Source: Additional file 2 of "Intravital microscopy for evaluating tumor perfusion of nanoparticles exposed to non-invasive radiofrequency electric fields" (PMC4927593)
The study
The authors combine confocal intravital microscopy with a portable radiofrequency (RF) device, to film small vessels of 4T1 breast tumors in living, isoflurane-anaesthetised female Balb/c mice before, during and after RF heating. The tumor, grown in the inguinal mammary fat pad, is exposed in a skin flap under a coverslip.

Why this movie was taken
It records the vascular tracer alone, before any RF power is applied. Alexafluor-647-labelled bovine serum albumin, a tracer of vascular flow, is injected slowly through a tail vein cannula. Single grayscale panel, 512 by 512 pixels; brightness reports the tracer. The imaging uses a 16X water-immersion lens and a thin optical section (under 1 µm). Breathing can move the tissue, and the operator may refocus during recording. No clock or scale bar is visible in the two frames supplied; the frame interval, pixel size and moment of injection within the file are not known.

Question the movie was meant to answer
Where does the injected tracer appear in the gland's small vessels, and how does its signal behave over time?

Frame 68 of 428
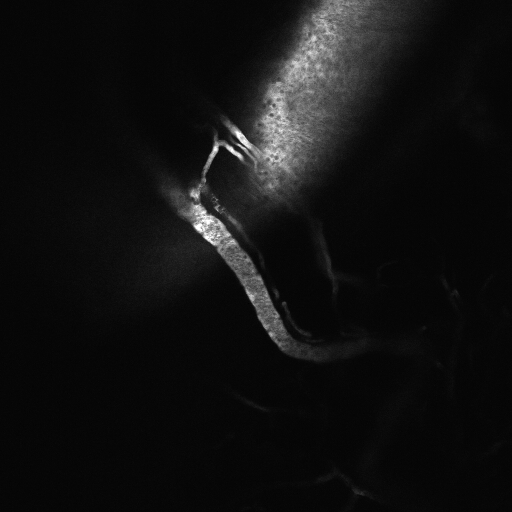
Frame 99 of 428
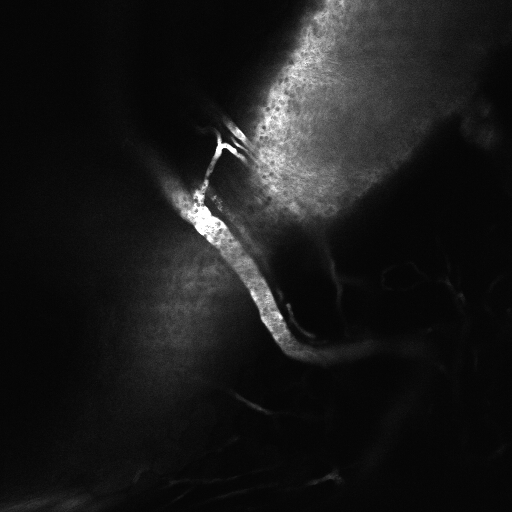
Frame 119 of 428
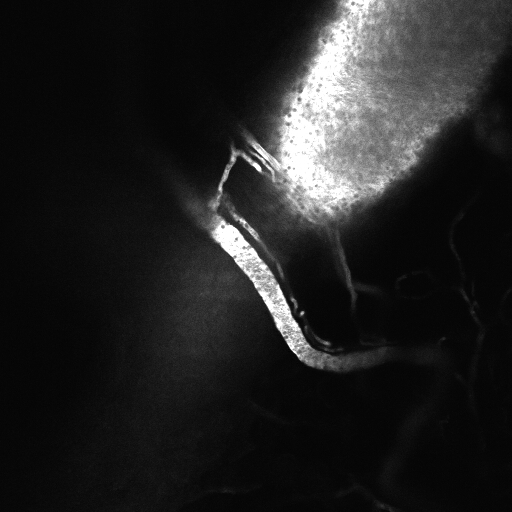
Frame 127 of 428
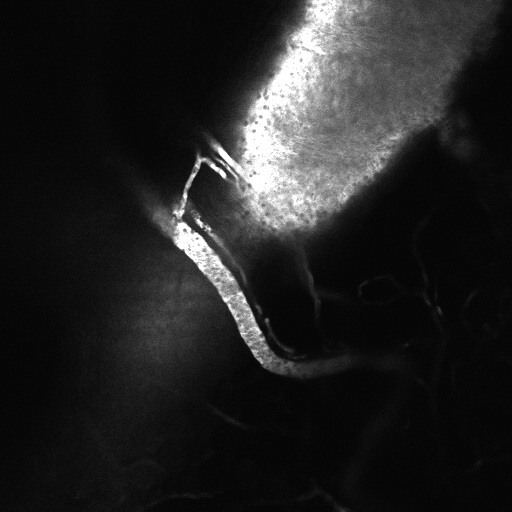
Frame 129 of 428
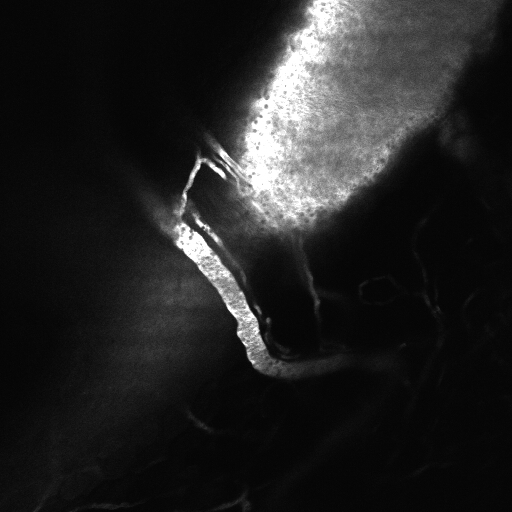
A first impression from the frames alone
Many round, tracer-excluding cells hold their places along a perfused vein wall. Seen: round dark bodies, wider than the moving specks in the stream, line the near wall. By my notes about seventy percent recur in place between frames 140 and 160, against a quarter to a third by chance and about a fifth in the vein's interior. The fine texture beside them keeps changing, so the vein is flowing. Inference: adherent leukocytes, before any RF is applied. Surgery, anaesthesia or the nearby tumor could have activated the endothelium. The background mentions no immune cells, and such adhesion could affect later nanoparticle delivery and the RF comparison.

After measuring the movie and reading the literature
White-cell-like bodies stick to a vein wall
Before any heating, about 13 of 15 round unlabelled bodies on one stretch of a flowing vein's wall, probably white blood cells, kept their places for close to a minute, as often happens after surgical exposure.

What cannot be tested comes first: no leukocyte label and no sham or tumour-free mouse exists in this file, so identity is inferred and cause is open. The evidence is one wall of one vein in one animal.

The albumin tracer fills plasma, so anything excluding it looks dark. Small round dark bodies line the large vein's wall facing the arteriole. Are they held there or passing?

Mostly held. With frames aligned on the arteriole alone, 13 of 15 bodies present at frame 130 were found in place in at least half of the later frames, against 7 of 90 control sites slid along the wall and 0 of 12 in the vein interior. Cohorts from frames 140 and 145 gave 15 of 20 and 11 of 16. Holding is not perfect: only 8 of 15 appear in at least three quarters of frames, and 3 of 20 in the second cohort mostly vanish. Breathing and focus may explain the gaps, or some cells leave. Earlier short windows agree, with 84 of 143 wall detections recurring against 60 of 572 controls; one early window also shows 4 of 14 interior bodies recurring, perhaps on the vein roof. Texture deeper in the vein is nearly replaced between frames, so blood is flowing. If the file spans the 800 s of Fig. 5, frames 130-160 last close to a minute.

At the second site, similar bodies slide along a smaller vein: 6 of 8 tracks go one way, while two short ones drift slightly back. The measurement can therefore detect motion, and such bodies are not generally part of the wall.

The simplest reading is leukocytes, adherent in the large vein and rolling or crawling in the small one. Thirty seconds of rest is a usual definition of adhesion, and surgical exposure alone provokes rolling in mouse cremaster. Size is weak support, at 4.8 versus 4.4 px for flowing specks, and endothelial bumps are not strictly excluded for the fixed bodies.

The source paper already shows the kind of event: Additional file 6 tracks one such object, apparently in the second-site vein, at 2.29 um/s and suggests macrophages. What remains new is the fixed population on the large vein, neither shown nor counted there. The RF movie cannot test repetition.

So the observation stands, the leukocyte reading is likely but unlabelled, and the biology is ordinary for exposed tissue. It is a caution that this vein may have been activated before RF; labelled neutrophils do aid nanoparticle leakage in 4T1 tumours, but no such effect was tested here.

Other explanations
1. Endothelial nuclei or wall bumps (about 10%). For: fixed positions; cannot be strictly excluded for the fixed bodies. Against: round, irregularly spaced discs, and similar bodies translate in the second vein.

2. Slow or stuck red cells (about 6%). For: they exclude tracer too, and size is close (4.8 versus 4.4 px). Against: a near-minute hold next to fast flow is unusual for red cells (established knowledge).

3. Platelet aggregates or tumour cells (about 2%): not separable without labels; uniform round discs make it less likely.

4. Registration hiding a common motion: rejected, arteriole-only alignment gives the same result.

5. Saturation, scan pattern or dense-detection chance: rejected as the main cause. Controls 7 of 90, interior 0 of 12; bodies are visible before saturation.

6. Triggers: surgery, isoflurane, coverslip, cooling, 4T1-driven neutrophilia or the injection. The movie cannot separate them.

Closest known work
Nearest: PMC4927593 (source, opened). Same kind of unlabelled dark body at a vein wall, apparently the same movie; it reports one slowly moving object. Left as new: the fixed population on the large vein, 13 of 15 holding place, beside sliding ones in a second vein.

PMC4396399 (passages opened): surgical exposure of mouse cremaster induces profound P-selectin-dependent leukocyte rolling. Same: exposure before treatment. Differs: tissue, and rolling not arrest.

PMC4010495 (passages opened): adherent leukocytes defined as stationary for at least 30 s. Same criterion; labelled cells, muscle.

PMC8341626 (passages opened): unlabelled cells seen dark against tracer, including rolling cells. Same contrast; bone marrow and lymph node.

PMC10674452 (passages opened): labelled neutrophils attach to and cross vessel walls in 4T1 tumours and aid nanoparticle leakage. Same tumour; labelled, in tumour vessels.

PMC8417109 (passages opened): rolling, arrest and crawling background.

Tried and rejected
Phase correlation failed in frames 138, 142 and 157; poorly aligned frames were left out and the result repeated with arteriole-only alignment. Template-selected spots favour persistent bodies and include arteriole pixels, so they were replaced by unselected cohorts. Hidden common motion, scan pattern and saturation were rejected as main causes. No body could be followed from frame 50 through 129 because of focus and tissue shifts; short windows were used instead. The second-site size measure returned no patches, and automatic tracking there gave only 8 tracks. Pixel size is unresolved: Figure S2 (155 pixels per 100 um) conflicts with the field implied by Figs 6-7. Searches on adhesion, negative contrast, anaesthesia and mammary flaps found no direct match.

